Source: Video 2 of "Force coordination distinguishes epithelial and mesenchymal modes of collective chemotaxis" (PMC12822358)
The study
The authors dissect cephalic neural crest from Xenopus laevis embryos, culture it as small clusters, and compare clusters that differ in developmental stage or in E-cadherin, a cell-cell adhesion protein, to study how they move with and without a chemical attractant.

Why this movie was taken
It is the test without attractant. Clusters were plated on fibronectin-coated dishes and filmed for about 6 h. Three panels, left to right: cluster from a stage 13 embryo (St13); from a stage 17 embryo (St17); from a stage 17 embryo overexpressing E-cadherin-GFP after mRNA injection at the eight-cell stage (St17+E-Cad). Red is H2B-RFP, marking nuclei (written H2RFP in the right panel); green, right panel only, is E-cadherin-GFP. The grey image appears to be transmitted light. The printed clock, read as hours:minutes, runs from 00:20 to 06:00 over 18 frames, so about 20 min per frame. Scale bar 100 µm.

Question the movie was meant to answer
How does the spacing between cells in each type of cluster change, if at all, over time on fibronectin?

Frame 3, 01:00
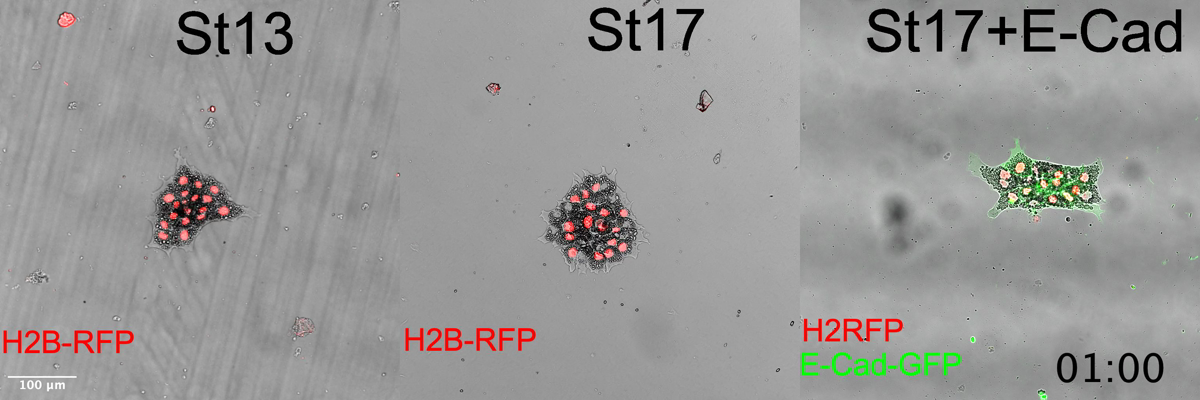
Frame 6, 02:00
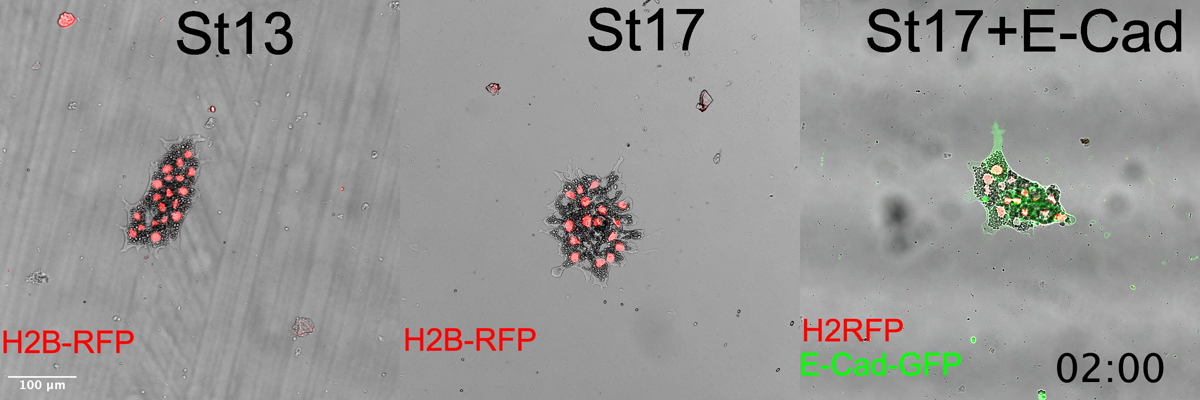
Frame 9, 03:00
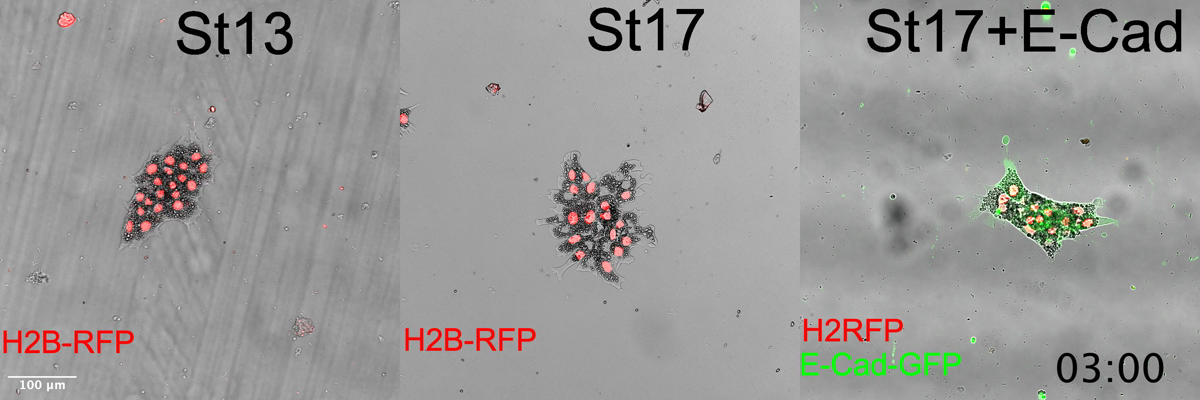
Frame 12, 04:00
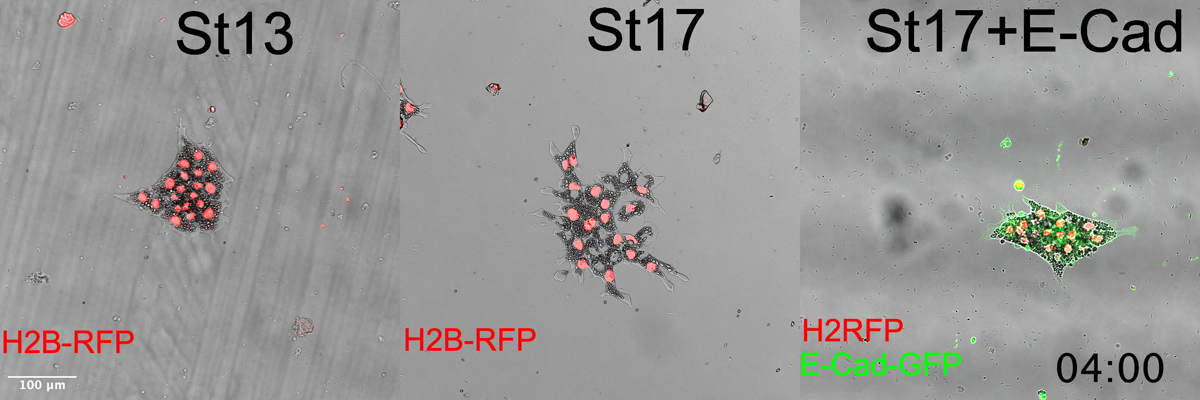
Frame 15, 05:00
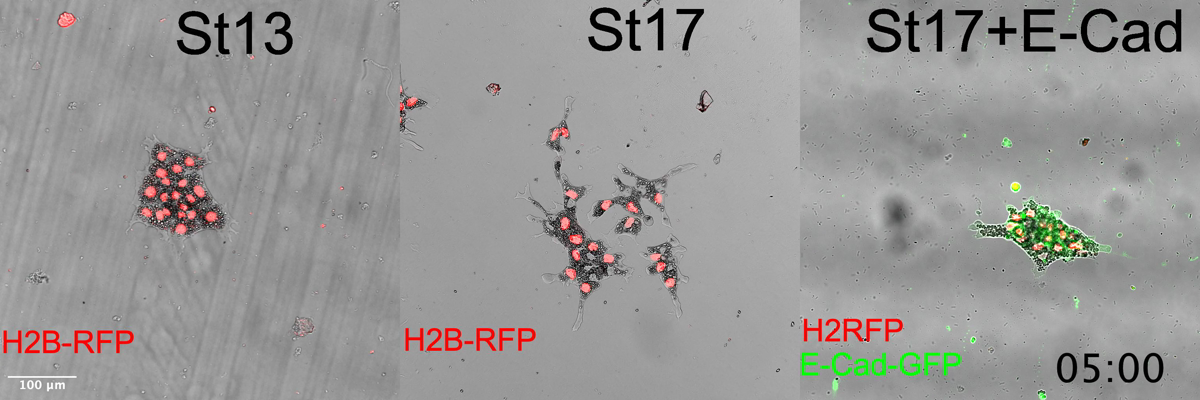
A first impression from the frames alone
The E-cadherin cluster recoils from alternating ends, like a collective stick-slip cycle. The cluster stretches, loses anchorage at one region and snaps inward near frames 5, 10 and 16, about 100 to 120 min apart. The end that fails seems to alternate: first the end facing away from the long-process corner cell, then that corner cell's own region, then the first end again. The body shifts toward the side that still holds, first one way and then back, so it moves as a unit without net direction. Inference: tension builds until the weakest substrate anchor fails, and E-cadherin passes the load across the group. Without an attractant to bias which end fails, this may give wandering instead of migration. Three events in one cluster cannot establish a rhythm.

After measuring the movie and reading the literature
E-cadherin cell cluster lurches inward; rhythm unproven
One small cluster of neural crest cells made stickier with E-cadherin lets go of the dish at one end and lurches inward a few times in six hours, but the events are too few to show that the ends take turns or keep time, and the last ones happen while what look like bacteria multiply in the dish.

The mechanism needs force, myosin or adhesion data, faster frames and clean replicate clusters; none is available. What follows concerns one cluster.

The E-cadherin cluster does lose its grip and lurch. In 5 of 17 frame-to-frame steps its centre moves more than the largest step of the similarly sized St13 cluster beside it, 16 µm. Between frames 4 and 5 the right side gives way: 19% of outline area is lost, the centre moves 31 µm left, and the long axis falls from 191 to 151 µm. Nuclei move in a graded way, about 47 µm near the failed end and 13 µm near the held end, and green remnants stay where the edge was. Between 9 and 10 the upper left lets go and the body shifts back 31 µm with almost no area change. Between 15 and 16 the right side collapses, losing 23% of area. Drift and repeated frames are excluded.

Whether the ends take turns cannot be settled. Merged into bouts, the failing side goes right, left, right, as the first reader said; for two ends and three events that happens by chance one time in four. Kept as separate steps, 7 to 8 and 9 to 10 both release the upper left, 15 to 16 and 16 to 17 both the right, and only 2 of 4 successions switch. Area shows no repeating interval, but 18 frames give little power and area barely registers the middle event.

The later events are confounded. Rod-shaped particles rise more than tenfold in this panel and look like dividing bacteria (identity inferred), while the cluster blebs and rounds up by frames 14 to 16. At frame 10 a bright round body, perhaps a dead cell or debris, appears near the vacated corner. Only the first recoil is clean.

My reading is ordinary: a small cohesive sheet held at a few corners shortens when one releases. Tension, adhesion failure and load through E-cadherin are untested. Published data cut both ways: the paper finds edge and junction traction not different without attractant, while earlier work finds weaker edge traction and adhesions with E-cadherin. St13 has similar junctional E-cadherin yet recoils less, which counts against E-cadherin level alone.

The paper shows first and last frames and scores nuclear spacing; no passage read describes recoils. Recoil after adhesion failure is known in single cells on fibres, and protrusion-retraction with force transmission in carcinoma clusters. The only other E-cadherin-GFP film has attractant and a far larger cluster, so repetition is untested.

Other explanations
1. Alternating stick-slip cycle, as proposed (about 12%). For: merged into bouts the failing side goes right, left, right (2 of 2 switches), 100 and 120 min apart, each after a stretched state. Against: as separate large steps only 2 of 4 successions switch; no area autocorrelation peak (low power); 25% chance by luck for three events, and an end that has just retracted has less left to lose.
2. Culture decline as a contributor to frames 16-18 (about 35%; low for frame 5). For: rods rise more than tenfold in this panel; blebs and a dense rounded mass by frames 14-16. Against: rods are few at frame 5; processes re-extend at frame 18.
3. Local cell death or tearing of the corner cell at frames 9-10 (undecided). For: a bright red-and-green round body appears near the vacated corner at frame 10 and persists. Against: it moves between frames 10 and 11 and could be drifting debris; the corner nucleus could not be followed.
4. Drift, stage jump or repeated frames: rejected.
5. E-cadherin-specific versus chance difference between two clusters: undecided, one cluster each.

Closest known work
Nearest, opened: PMC4552721. Same: Xenopus migratory neural crest with added E-cadherin, dispersion blocked, edge traction and adhesions reduced, random traction inside. Differs: no time course of whole-cluster recoils in the passages read.
PMC10300198 (opened): cohesive clusters of 6-15 carcinoma cells move by protrusion and retraction, with force through junctions. Differs: cell type, no alternating ends described in passages read.
PMC6414652 (opened): stretch, adhesion failure, recoil and translocation, abolished by blebbistatin or Y27632. Differs: single cells on deformable fibres.
PMC8786814 (opened): theory of traction against contractility making clusters spread or retract; no discrete anchor failures in the passages read.
Shellard 2018 (pulsed rear contraction) is known only through the source paper's citation; not opened.
LEFT AS NEW: a time course of large end-releases in one E-cadherin neural crest cluster; no new mechanism.

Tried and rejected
Loose segmentation took in debris and the round body; replaced by a stricter mask. Movie 3 St13 area measure failed (mask jumped to the bead); discarded. Nuclear matching for 15->16 rejected (7 of 12 matched, implausible stretch 1.49). Drift and repeated frames rejected. Rhythm sought by area autocorrelation and not found, at low power. My first draft said that alternation was absent; that leaned on 13->14, a step no larger than St13 shows, so it is narrowed to 'not established'. The draft's rod length in micrometres was wrong and is now in pixels. Stick-slip searches gave no multicellular paper, weak evidence because they cover open titles and abstracts only.

